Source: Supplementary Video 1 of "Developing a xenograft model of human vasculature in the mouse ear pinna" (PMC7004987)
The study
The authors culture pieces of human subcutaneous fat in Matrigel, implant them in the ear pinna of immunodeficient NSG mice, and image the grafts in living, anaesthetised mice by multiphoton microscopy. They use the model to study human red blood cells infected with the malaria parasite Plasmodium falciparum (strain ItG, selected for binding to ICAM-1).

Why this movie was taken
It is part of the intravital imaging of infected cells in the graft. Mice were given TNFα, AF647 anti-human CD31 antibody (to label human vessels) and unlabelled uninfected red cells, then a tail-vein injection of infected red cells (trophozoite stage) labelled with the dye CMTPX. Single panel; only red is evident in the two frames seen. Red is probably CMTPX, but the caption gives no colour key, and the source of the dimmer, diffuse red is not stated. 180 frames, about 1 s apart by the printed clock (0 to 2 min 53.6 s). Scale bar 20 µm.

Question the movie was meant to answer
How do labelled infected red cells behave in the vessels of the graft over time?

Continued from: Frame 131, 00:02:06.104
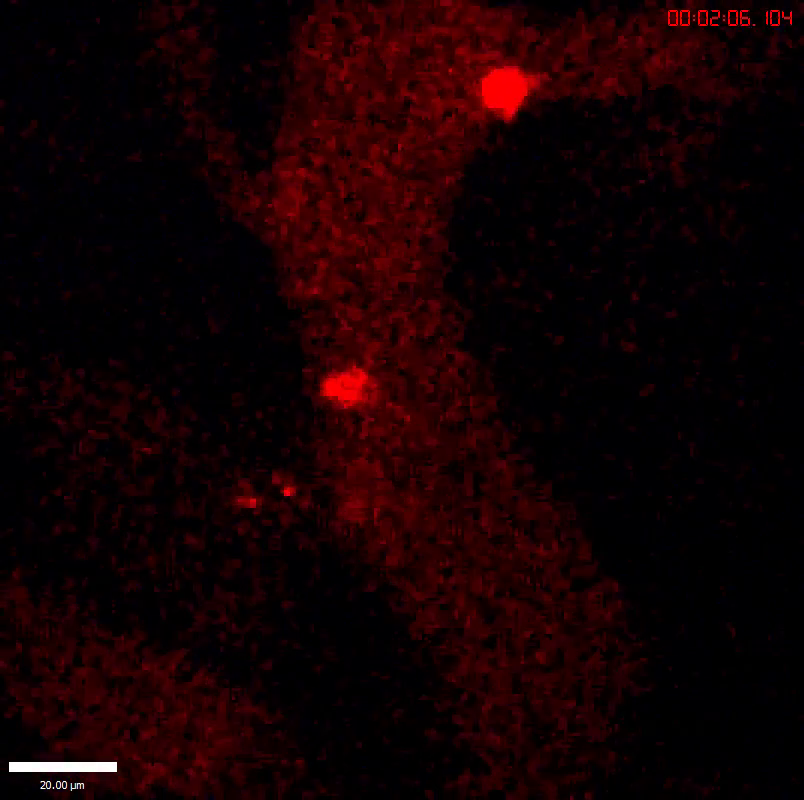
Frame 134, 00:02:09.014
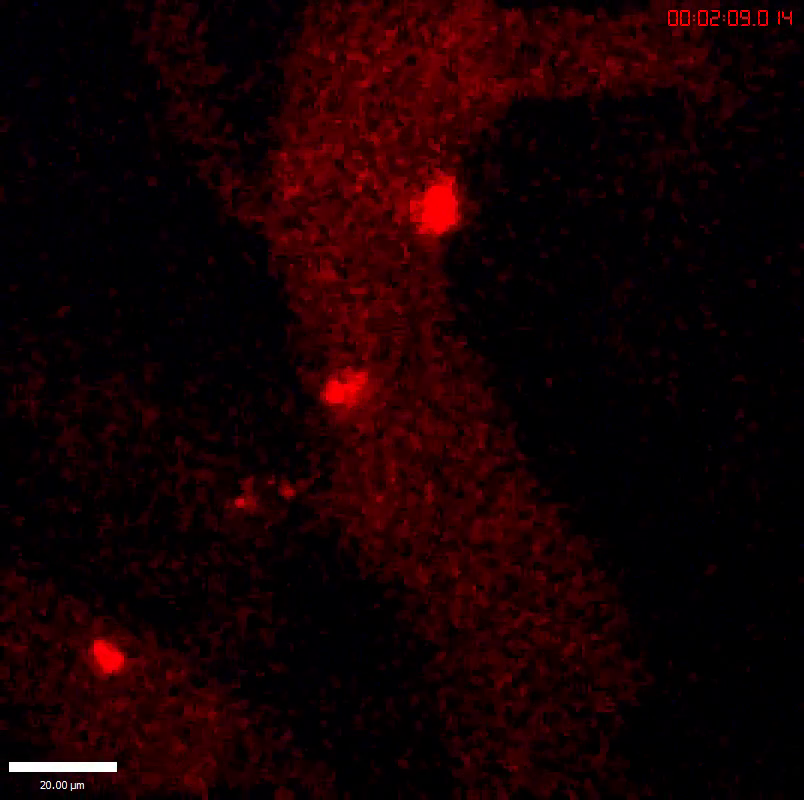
The newly arrived infected cell slows at the inner corner and then breaks away, while the first cell stays held on the opposite wall. The newcomer moves about 6 µm in the first second and about 3 µm in the next, turning oblique against the corner, then jumps roughly 18 µm down the main vessel, still beside the wall. This slowing and release fits short-lived adhesive bonds giving way under flow, though uneven flow at the corner could contribute.

That burst shows that blood is moving in the main vessel just upstream of the first cell, which has shifted less than 1 µm and has now been nearly stationary for about 17 s. Stalled flow is therefore a weaker explanation for its stop and firm adhesion a stronger one, although shear at its own wall may be lower.

In the neighbouring vessel, a blurred patch appears at 127 s, is gone a second later, and a compact infected cell is there at 129 s. These are probably two separate cells in transit, suggesting that vessel is perfused too.

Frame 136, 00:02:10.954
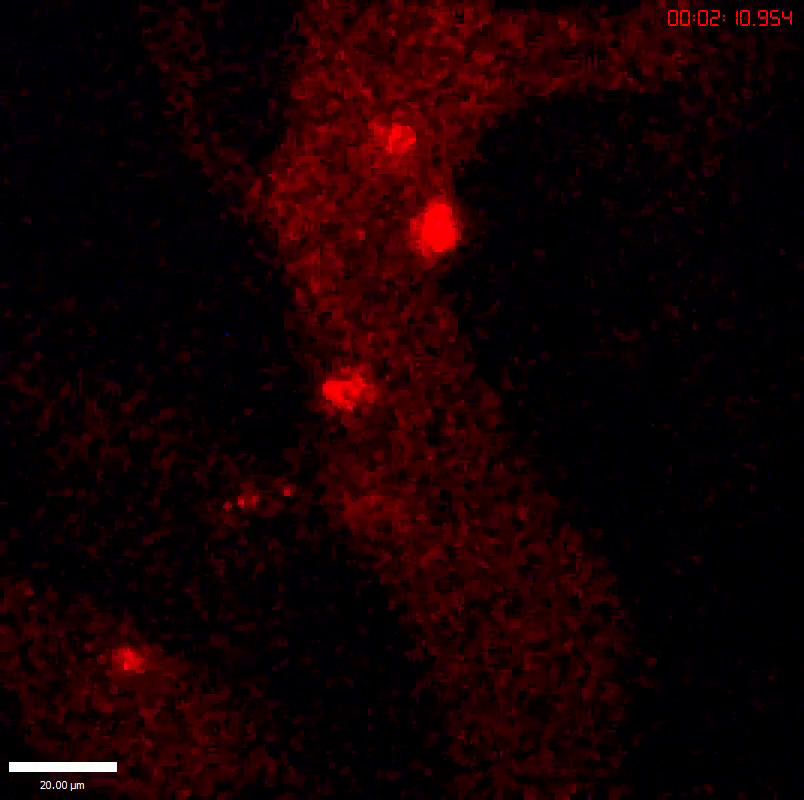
The newly arrived infected cell is caught again by the main vessel wall, so its burst was only a short release between two slow phases. After jumping about 19 µm in a second, it now advances only about 4 µm in 1.9 s, roughly 2 µm/s, staying beside the same wall. Rapid re-braking without leaving the wall fits rolling in which adhesive bonds fail and soon re-form, although slower flow at the wall or a fluctuating blood supply could add to it.

The first cell stays held on the opposite wall, moving less than 1 µm while its outline broadens and becomes more uneven, perhaps by turning on its tethers. Two cells a short distance apart thus show rolling-like travel and near arrest.

Another, dimmer infected cell appears in the lumen near the junction; one frame cannot show whether it is binding.

In the neighbouring vessel, the infected cell moves about 4 µm, then barely shifts as it dims. My "in transit" reading was too simple: if this is one cell, it is pausing, possibly at a wall out of focus.

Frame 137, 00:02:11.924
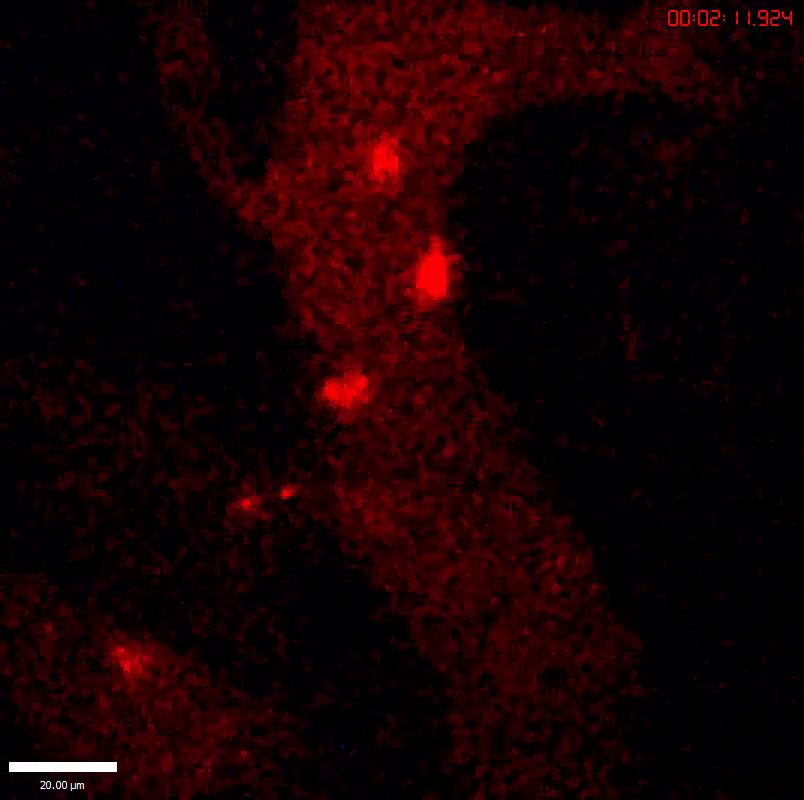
The bright newcomer slips again without leaving the wall: it moves about 8–9 µm downstream in one second, some fourfold faster than in the previous two seconds. It narrows to a teardrop with its point upstream, as expected if flow pulls the cell against a trailing tether, although motion during the scan could also stretch it. This renewed slip fits rolling on bonds that fail in clusters; my "caught again" described only a brief slow phase.

The dimmer cell near the junction moves about 5 µm and grows more distinct, so it is neither arrested nor swept away. It lies away from both visible side walls, so it may be rolling along the vessel's roof or floor, though slow local flow is possible.

The first cell remains held, now for about 20 s, while cells upstream keep moving, which again favours adhesion over a general stall. The cell in the neighbouring vessel barely shifts, supporting a pause there.

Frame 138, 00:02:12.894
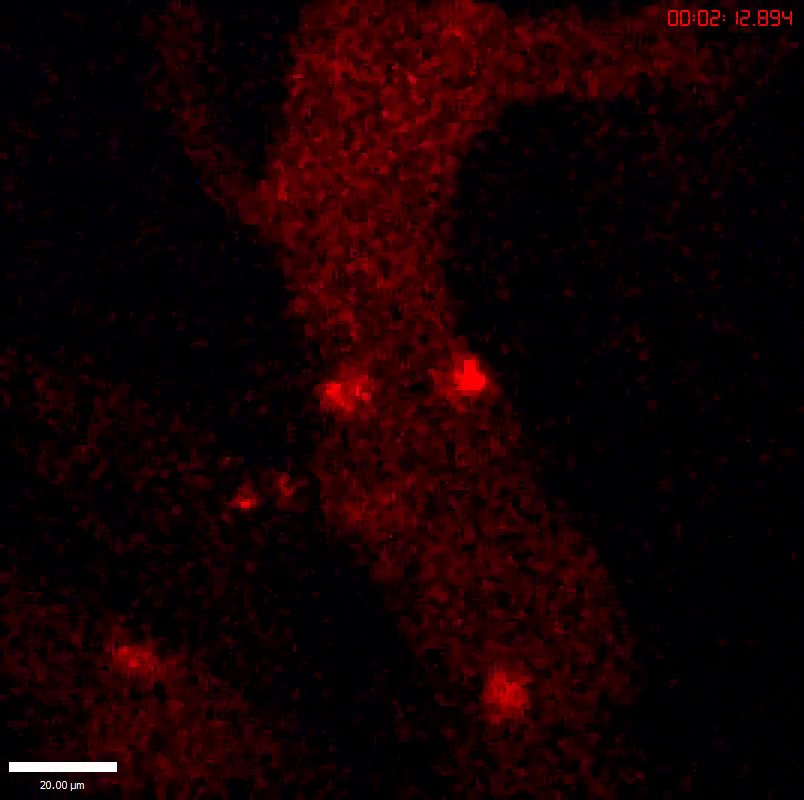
The bright infected cell makes its largest slip since leaving the inner corner yet is still beside the main vessel wall, consistent with adhesive bonds breaking and not yet fully re-forming. It advances about 20 µm in one second, more than double the previous step, follows the wall's bend and changes from a teardrop to a compact shape, as if a trailing tether had let go. Weak near-wall contact or a local surge in flow could do the same.

The dimmer cell has gone from near the junction, and a similar cell now lies about 100 µm downstream in the lumen. If they are the same, it was released into the stream at roughly 100 µm/s, so my suggestion of rolling on the roof or floor describes at most a brief phase. It may instead be a new arrival.

The first cell, now almost opposite the bright one, stays held for about 21 s with a patchier outline. This contrast favours differences in individual cell adhesion or local endothelium. The neighbouring vessel's cell remains paused.

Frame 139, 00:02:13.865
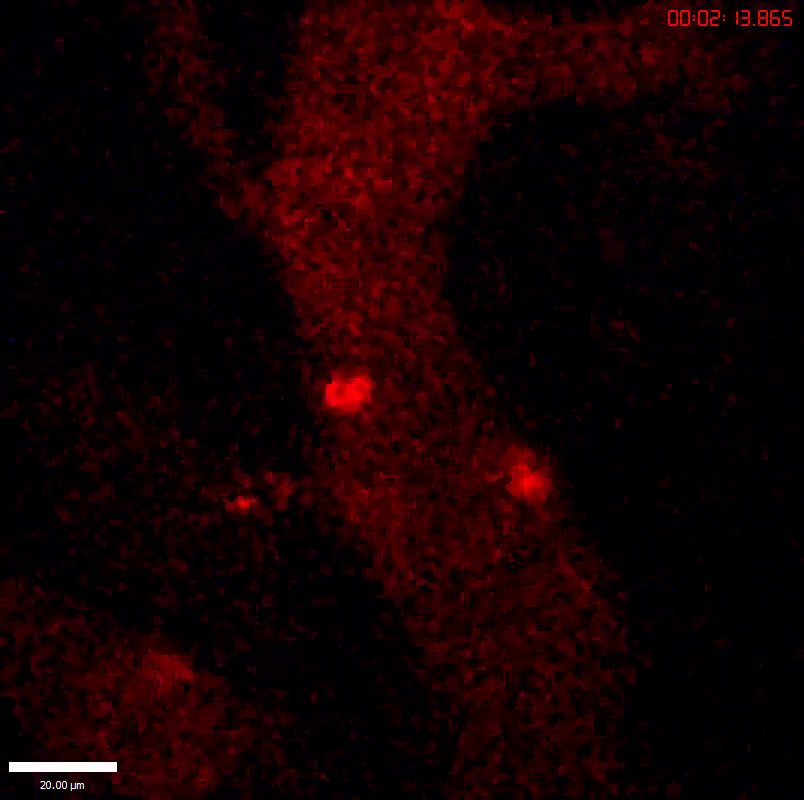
The bright infected cell has largely lost its grip on the endothelium: it covers about 23 µm in one second, matching its previous step, with no re-braking. It still follows the wall's curve, so it is probably skimming through slow near-wall fluid with few or no working bonds, rather than rolling as before. It dims and shows a faint upstream tail, which could be stretching, a tether or a slight loss of focus.

The first cell, on the opposite wall, remains held for about 22 s, moving less than 1 µm. Its signal becomes more compact and even, so the patchiness I noted was short-lived, perhaps from turning on its bonds.

The downstream cell has disappeared from the lumen, consistent with flow carrying it away, although it could have changed depth. In the neighbouring vessel, the signal fades and shifts about 6 µm; if this is the same cell, its pause has ended, so any binding there was brief.

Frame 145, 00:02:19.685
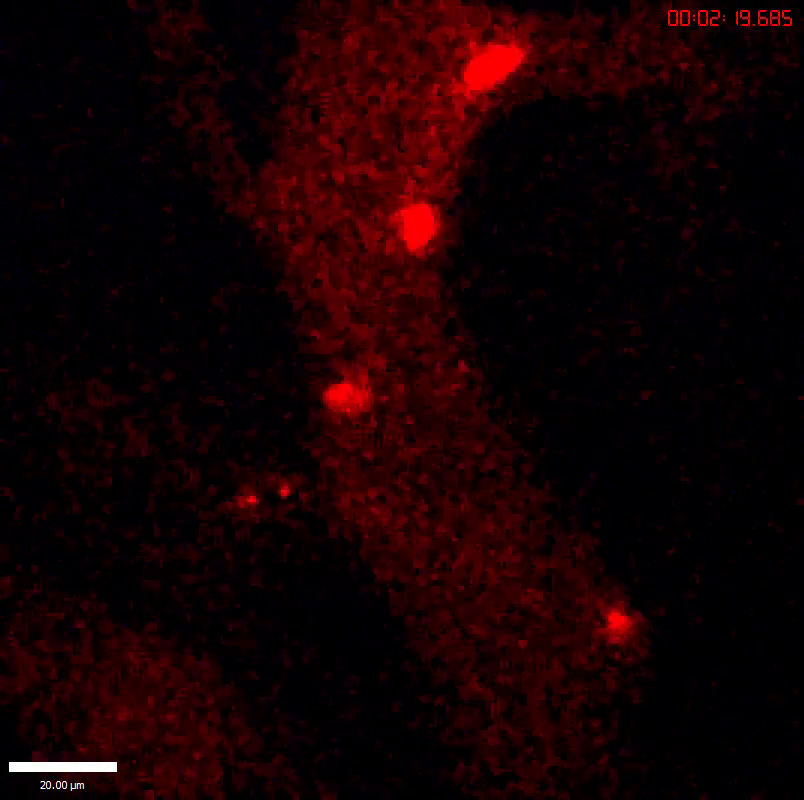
The bright infected cell regains its hold on the endothelium, so the loss of grip in my last note was temporary. It slows from about 23 µm/s to 10–13 µm/s, then to about 5 µm/s, and from about 137 s creeps at only 0.5–1.5 µm/s along the same wall, about 30 µm farther downstream. Braking at a new site beside a wide lumen fits fresh adhesive bonds forming as the cell skims the wall, although weaker local flow could contribute.

The first cell stays held on the opposite wall, now for about 28 s, moving less than 1 µm.

Two more infected cells arrive within the final second, one elongated at the inner corner and one rounder, about 33 µm downstream beside the same wall. Their entry shows that blood still flows upstream, and the route may funnel cells along this side, but one frame cannot show whether either is binding.

The neighbouring vessel's cell fades and is gone by about 136 s, swept away or out of focus.

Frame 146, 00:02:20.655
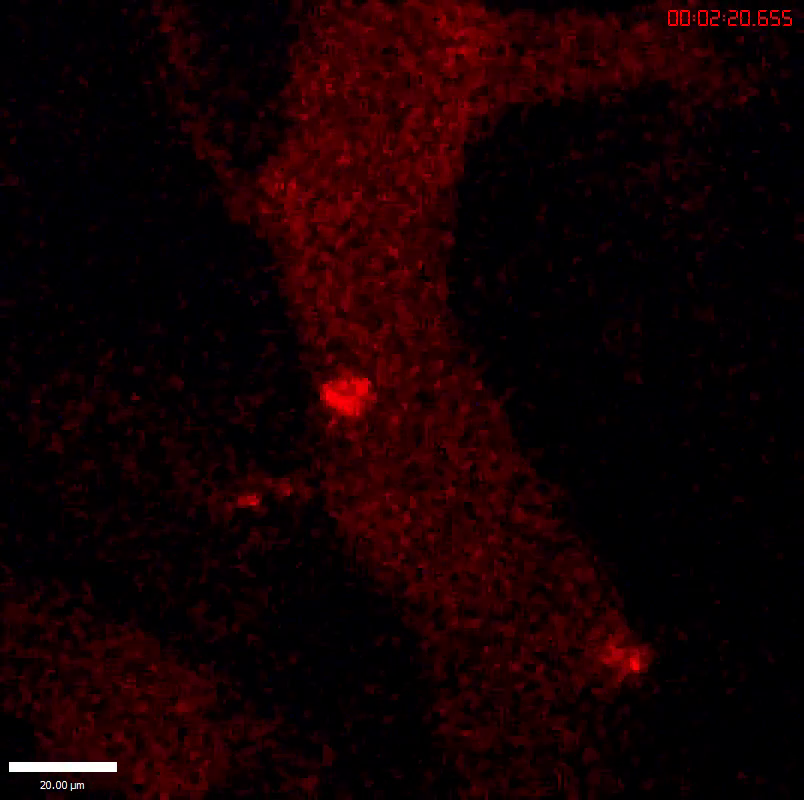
The vessel wall retains two infected cells but not the two new arrivals, which are both gone within 1 s. If the rounder newcomer stayed in the imaging plane, it must have moved at roughly 100 µm/s or more to clear the visible vessel, though either cell could have changed depth. Neither was evidently bound for long, so passing close to this wall is not enough to hold a cell.

The bright cell that had been creeping at 0.5–1.5 µm/s slips again, moving about 7–8 µm downstream along the same wall as its signal dims and breaks up. This fits its new bonds failing under flow, so the hold I described was brief; the patchiness may reflect turning, tethering or a shift in focus.

The first cell stays held on the opposite wall, now for about 29 s, moving less than 1 µm. Its signal becomes crescent-like around a dimmer patch, probably as it tilts on its bonds. The flow evident upstream again favours adhesion for this cell.

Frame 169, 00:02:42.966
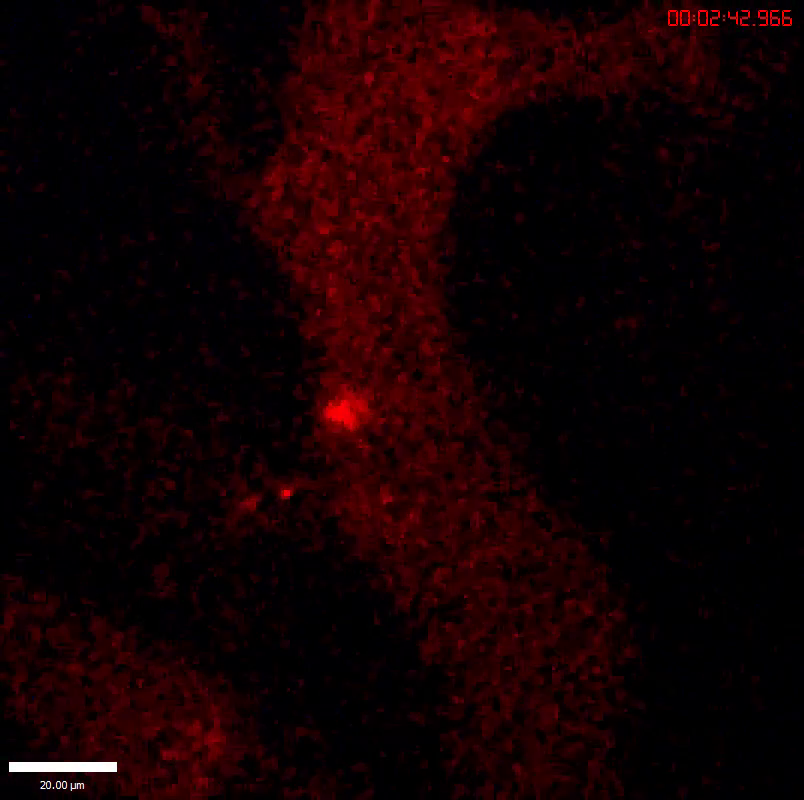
The first infected cell stays near arrest on the main vessel wall but still creeps, so its adhesion is strong without being fixed. It moves about 3 µm downstream in 22 s, roughly 0.15 µm/s, mostly before about 155 s, while the specks beside the vessel shift less than 1 µm. My repeated "held" should therefore read as near arrest with slow creep, now for about 50 s. Bonds breaking one at a time at the upstream edge while others hold would produce such creep; its changing outline may reflect slow tilting on those bonds.

Flow past this cell has not stopped. At about 146.5 s another infected cell, blurred and drawn out along the vessel, shows in the lumen about 26 µm directly upstream and is gone a second later. If it stayed in the imaging plane it left the visible vessel at 100 µm/s or more, passing the first cell without dislodging it. This is the closest gauge yet of flow beside the arrested cell, and it strengthens adhesion as the cause.

The bright cell on the opposite wall slows after its slip, travelling about 9 µm in 3.9 s, near 2.3 µm/s, as it fades. It is gone by about 146 s, carried beyond view or out of focus, so its hold again proved transient. A faint patch in the neighbouring vessel may be another, out-of-focus cell.

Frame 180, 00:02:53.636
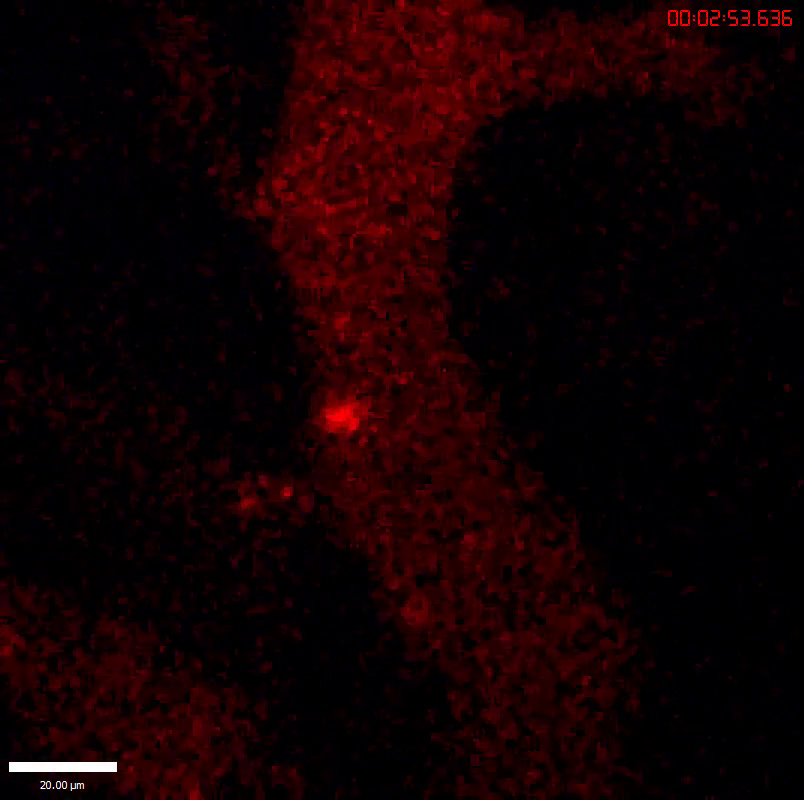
The first infected cell ends the movie still near arrest on the main vessel wall, now for about a minute. It shifts only about 1 µm in 10.7 s, close to the frame-to-frame jitter, while the specks beside the vessel stay put; the slow creep I described is barely detectable now. Its bonds are probably longer-lived or more numerous than those of the cells that slipped away, since the lumen beside it is too wide to trap it. It has also become dimmer and smaller in view than when it first stopped, probably from bleaching or a slight change in depth.

A faint, cell-sized patch appears about 38 µm downstream along the same wall in the last frame, perhaps a dim or out-of-focus infected cell, but one frame cannot show whether it binds. No bright cell passes, so flow remains ungauged here. The faint patch in the neighbouring vessel is gone within 2 s, consistent with transit.

Across the movie, infected cells passed through, moved in a rolling-like way or nearly stopped, and one cell went from probably plugging a side branch to rolling and then near arrest. Wedging fits its first hold and differences in adhesion fit the rest best, but the movie identifies neither receptor nor vessel species.

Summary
Trophozoite-infected red cells are stiff and display adhesins that can bind endothelium, so vessel width, flow and brief bonds together set each cell's speed. In this branching vessel, about 30 µm wide, one infected cell stayed at the mouth of a side branch until about 75 s, creeping slowly. When it moved out, the branch behind it filled with lumen signal within about 5 s, so the cell had probably plugged it. It then travelled about 30 µm along the main vessel wall between 79.5 and 105.7 s, in a rolling-like, stop-and-go way. From about 112 s it was nearly arrested, creeping only about 7 µm by 173.6 s.

A second cell moved slowly along the opposite wall from about 16.5 to 80 s, pausing and slipping. Two more arrived close together by the same route at 121–123 s; one body remained in view, alternating slow phases with slips of about 20 µm/s, and was gone by 146 s. Other cells crossed within a second or two, from about 42 s until 146.5 s, so flow continued while others were held. Differing adhesion explains the wall behaviour best, with local shear a possible contributor.

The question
The movie answers the question partly. It shows clearly that labelled cells, presumably infected, pass through, move slowly along the wall or nearly stop, and that single cells switch between these states. Comparing 75.7, 86.3, 105.7 and 173.6 s shows the first cell leave the side branch, the branch fill, and the cell travel and nearly stop; 132.9 s shows it held opposite a slipping cell, with another cell farther downstream.

The movie does not show why. With no separate CD31 outline, receptor block or uninfected labelled cells, neither human endothelium nor ICAM-1 binding is established, and published flow-chamber work disagrees on whether ICAM-1 supports rolling (PMC7066226). One-second sampling in one plane can also miss fast cells or confuse their identities.

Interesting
First, the side branch was barely visible while the first cell sat in its mouth, and its signal more than doubled once the cell left and stayed raised. One wedged cell may have shut off a whole branch. The brightening is clear; plugging is the likeliest cause, though the branch could have changed width or depth. A plasma tracer imaged through the full depth would test this.

Second, the same cell then changed from rolling-like travel to near arrest about 40 µm beyond its side branch, and stayed there as another cell went by at 146.5 s. Bonds may have accumulated, or the endothelium there may be stickier. The change is clear; its cause is uncertain. Mapping ICAM-1 and CD36 at stopping sites, then blocking each, would test this.

Third, a cell slipped at about 8–9, 20 and then 23 µm/s over successive seconds, yet slowed again beside the same wall. Trailing tethers may break and new bonds re-form, or flow may surge. The speed changes are fairly secure if this is one cell; tethers are a guess, and the body may even be two cells together. Faster volumetric imaging with a flow tracer and membrane label would help.

